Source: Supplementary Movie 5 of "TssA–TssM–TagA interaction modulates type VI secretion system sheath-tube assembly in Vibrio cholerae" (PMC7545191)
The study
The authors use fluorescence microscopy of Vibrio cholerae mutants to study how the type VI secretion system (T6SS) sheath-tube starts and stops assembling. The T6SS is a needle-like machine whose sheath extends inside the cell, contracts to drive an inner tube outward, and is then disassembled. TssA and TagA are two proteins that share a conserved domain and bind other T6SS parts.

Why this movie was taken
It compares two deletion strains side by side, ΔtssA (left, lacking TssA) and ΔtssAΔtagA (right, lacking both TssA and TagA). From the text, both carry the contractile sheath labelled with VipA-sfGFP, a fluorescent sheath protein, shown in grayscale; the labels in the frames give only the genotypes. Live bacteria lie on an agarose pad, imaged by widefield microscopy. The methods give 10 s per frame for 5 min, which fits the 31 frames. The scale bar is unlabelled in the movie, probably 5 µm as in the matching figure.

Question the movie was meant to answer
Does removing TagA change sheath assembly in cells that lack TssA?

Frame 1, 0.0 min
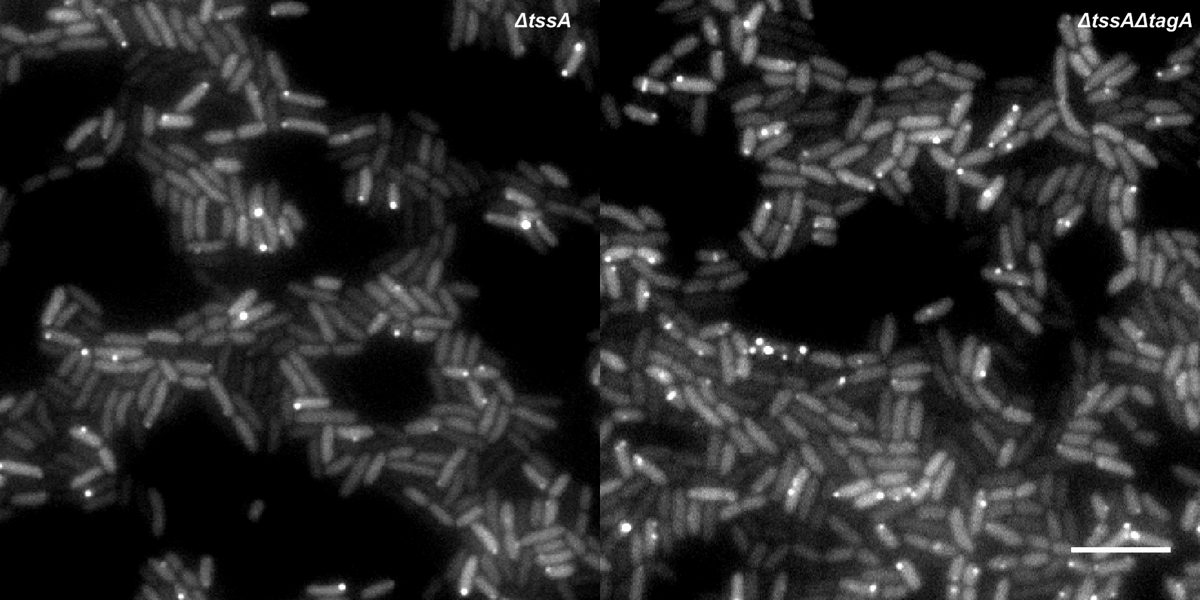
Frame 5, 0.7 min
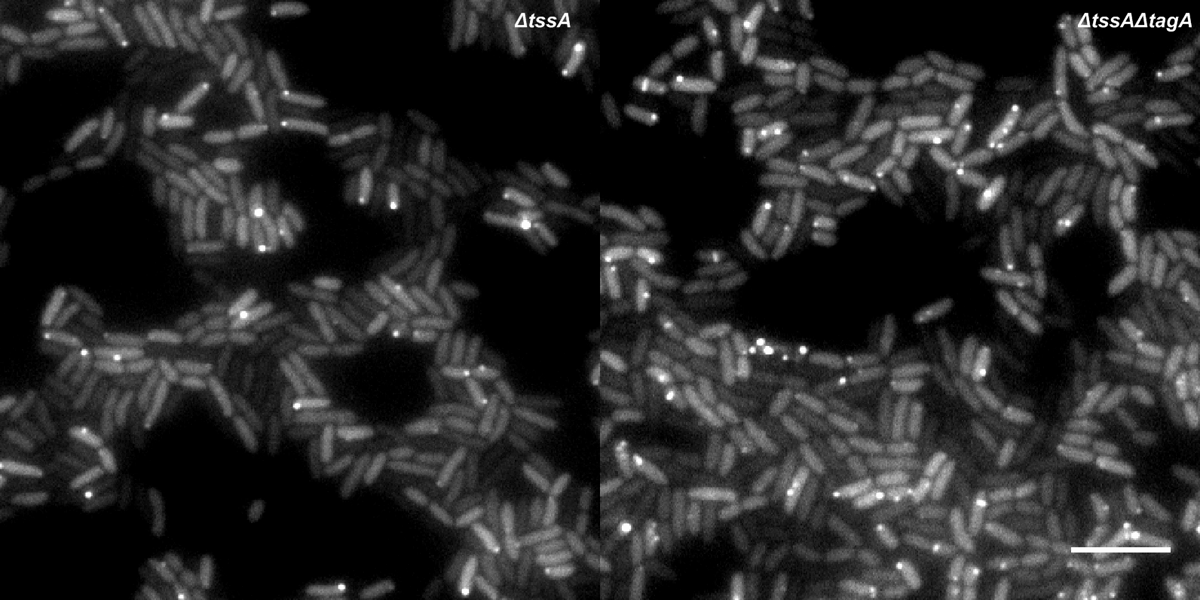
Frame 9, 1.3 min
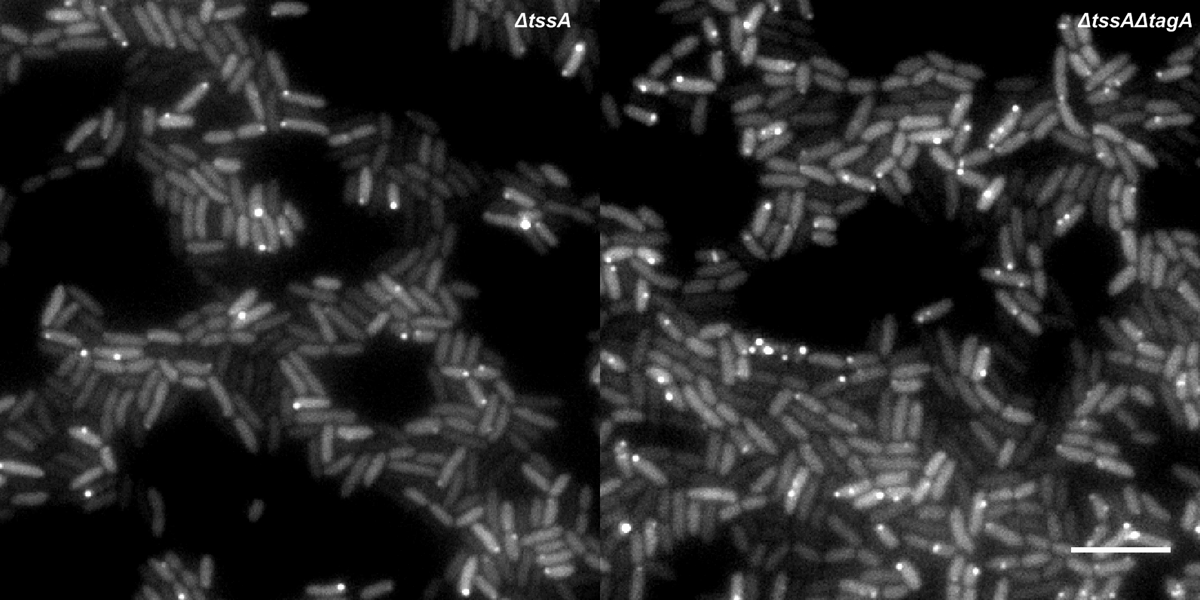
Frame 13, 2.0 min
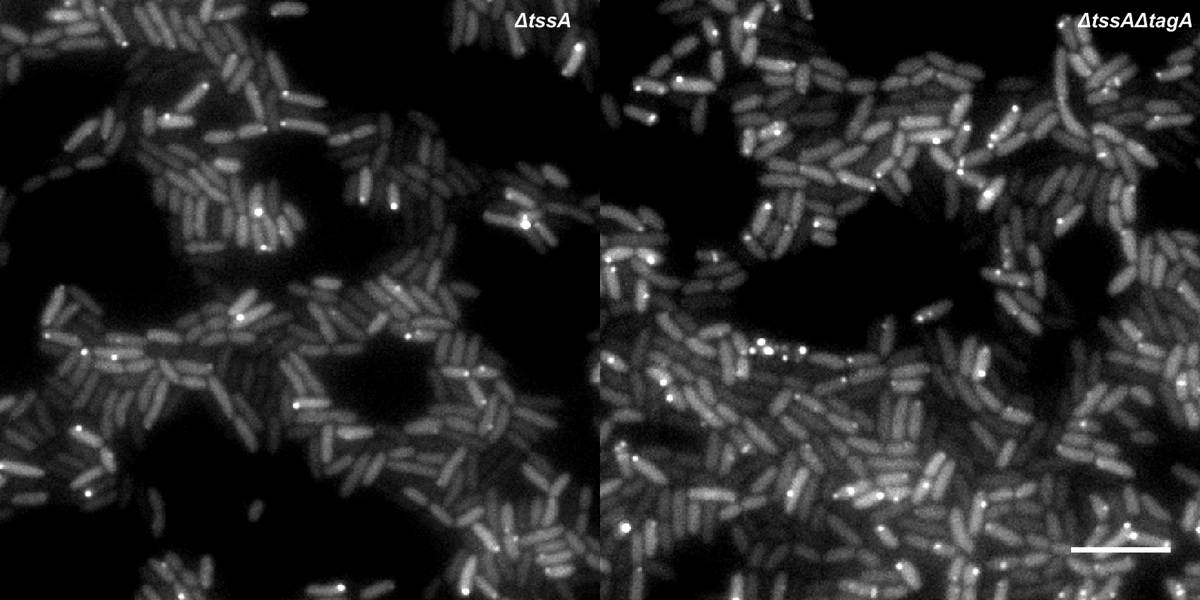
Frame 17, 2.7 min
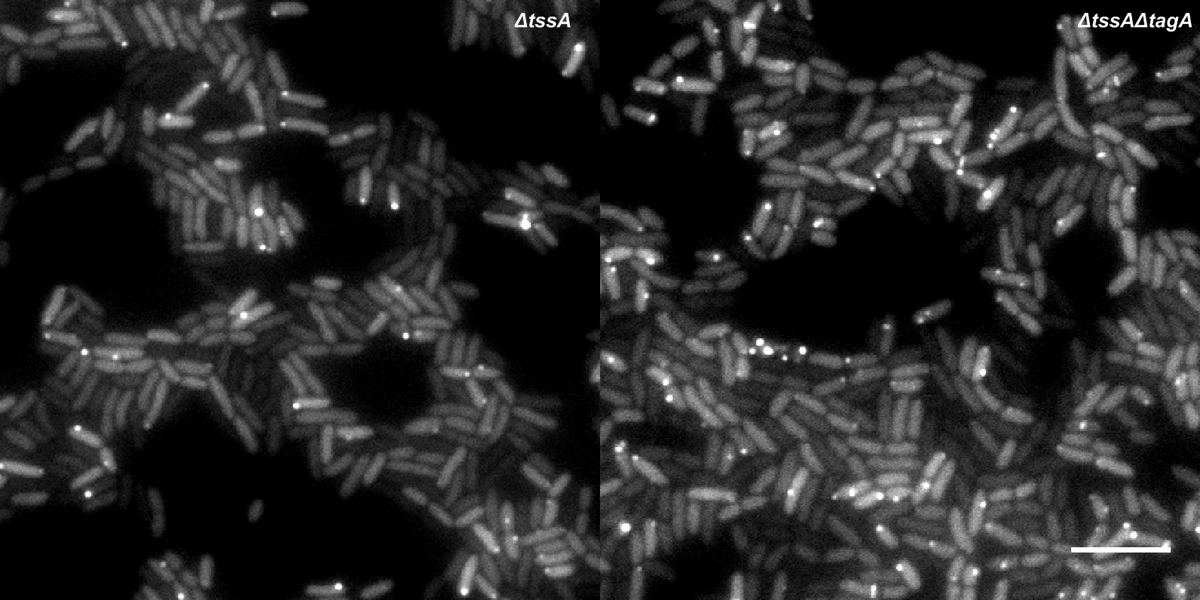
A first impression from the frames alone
Losing TagA restores complete sheath cycles in cells without TssA but not the growth speed. Seen: at least eight ΔtssAΔtagA bars shorten into compact bodies, six of these then fade, and four more bars are extended or growing at the end. No comparable bar is seen in ΔtssA. Growth is about 2-5 nm/s, near the published ΔtssA speed and far below wild type (PMC6745524, cited in the notes). Inference: two functions separate. TagA acts negatively on whether a sheath starts or survives early growth, while TssA sets elongation speed. A protein known for stopping finished sheaths would then also act on young ones, perhaps by occupying a baseplate or sheath-end site that TssA normally protects.

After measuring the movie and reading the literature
Losing TagA revives a few slow-growing needles
In one field of cholera bacteria lacking the helper protein TssA, also removing TagA was accompanied by a few needle machines that extend, shorten and fade, and the six that could be timed well grew slowly.

What could not be tested comes first. The double mutant appears in one field of one movie, with no labelled TagA and no TagA put back. Frames 10 s apart cannot tell failed starts from early loss. My automatic speed tracker did not show slow growth (13.4 nm/s in the double mutant, 8.6 in parental), and my event detector disagrees with the authors' own ordering of the ImpA strains. The claims below are cut to fit.

The type VI needle is built by stacking a sheath inside the cell. TssA helps it grow; TagA stops it at the far side. The movie asks what TagA does when TssA is absent.

By eye, none of the 14 strongest candidates in ΔtssA is a bar that extends and shortens. In ΔtssAΔtagA about ten bars do appear among 28 crops; four, perhaps five, shorten and fade. That is the behaviour the first reader described, in smaller numbers than its eight and six. The detector gives 30 against two, a screen rather than a rate. Drift is below one pixel.

Of ten hand-picked growing bars, six have tight fits, 1.5-4.1 nm/s over 100-180 s; two are noisy and two uninformative. In the parental panel of Movie 4 about seven of 14 events are clean bars, and all seven fill within about one to three frames. The choice of bars favours slow ones. Published speeds are 3 nm/s in ΔtssA, 13 in ΔtagA and 23 in wild type (PMC6745524). Slow growth is therefore likely, not shown for the strain.

That TagA holds back assembly without TssA rests mainly on the authors' three replicates (Fig. 5e,g). Where it acts is inference. 'Restores' is too strong: assembly stays 20-fold below parent and killing does not return.

The main result and its mechanism are in the source paper: Fig. 5 quantifies it and Fig. 6b draws TagA on the baseplate in ΔtssA. An earlier paper saw TagA at initiation sites in about 10% of cases and found that excess TagA blocks assembly.

What is left is small: a rough speed for six double-mutant sheaths, which I did not find in the parts of the paper I read, and which sits awkwardly with its phrase 'wild-type-like'. It is what slow growth without TssA would predict. Blinded kymographs at 1-2 s per frame in parent, ΔtssA, ΔtagA and the double mutant would decide it; labelled TagA in ΔtssA would test the site.

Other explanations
1. Field choice, density or brightness (about 5% as sole cause of the activity difference). For: one field per strain, detector sensitive to display. Against: Fig. 5e and 5g, n=3 each.
2. Indirect effect of tagA deletion, for example on TssM level or availability (about 20%). For: extra TssM revives ΔtssA more strongly (Fig. 5e). Against: TagA pulls down baseplate and membrane-complex parts (Fig. 6a). Not tested by the movie.
3. TagA affects early survival, not starting (about 25%). For: static spots are common in ΔtssA. Against: nothing decisive; I did not see bars start and abort, but short attempts would be missed at 10 s.
4. The slow speeds are a selection effect (about 20%). For: bars were hand-picked among long-lasting objects; 9 of 14 automatic tracks gave 8-56 nm/s in 10-40 s. Against: some of those nine are moving cells (387,220); but the others were not all inspected, so this stays open. 
5. Slow growth comes from losing TagA (about 10%). For: ΔtagA lowers speed to 13 nm/s. Against: ΔtssA alone gives 3.

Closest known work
PMC7545191 (opened, source): same activity result and same mechanism; no growth speed found in the parts read. PMC6745524 (opened in passages): nearest independent paper; ΔtssA 3 nm/s, ΔtagA 13, wild type 23; excess TagA blocks assembly; TagA at initiation sites in about 10% of cases. Same: slow growth without TssA, negative action of TagA. Differs: no ΔtssAΔtagA speed in the passages read. Left as new: only the rough speed of six well-timed double-mutant sheaths. PMC7896307 (opened in passages): stabilisers of short-TssA systems, a different question. PMC11106082, PMC4969574 (not opened, seen in searches 20, 35).

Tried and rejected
Static threshold: similar elongated counts in both panels (4.5 vs 5.3 per frame at the strictest cut, higher in ΔtssA at the loosest); it responds to bright cell bodies, so a temporal baseline replaced it. Automatic speed tracker: parental 8.6, ΔtssAΔtagA 13.4, ΔtssA/pTssM 17.5, ΔtagA 17.2, ΔΔImpA 5.3 nm/s; it does not recover the fast parental growth visible by eye, so it is judged unreliable, but it does count as a measurement that did not support slowing. Event detector across panels: ordering disagrees with Fig. 5e for the ImpA strains and gives pTssM 72 vs parental 104, far closer than Fig. 5e; usable only as a screen. Slow growth in ΔtssA/pTssM: only about 2 of 12 automatic events were readable as slow, too few for a claim; withdrawn.

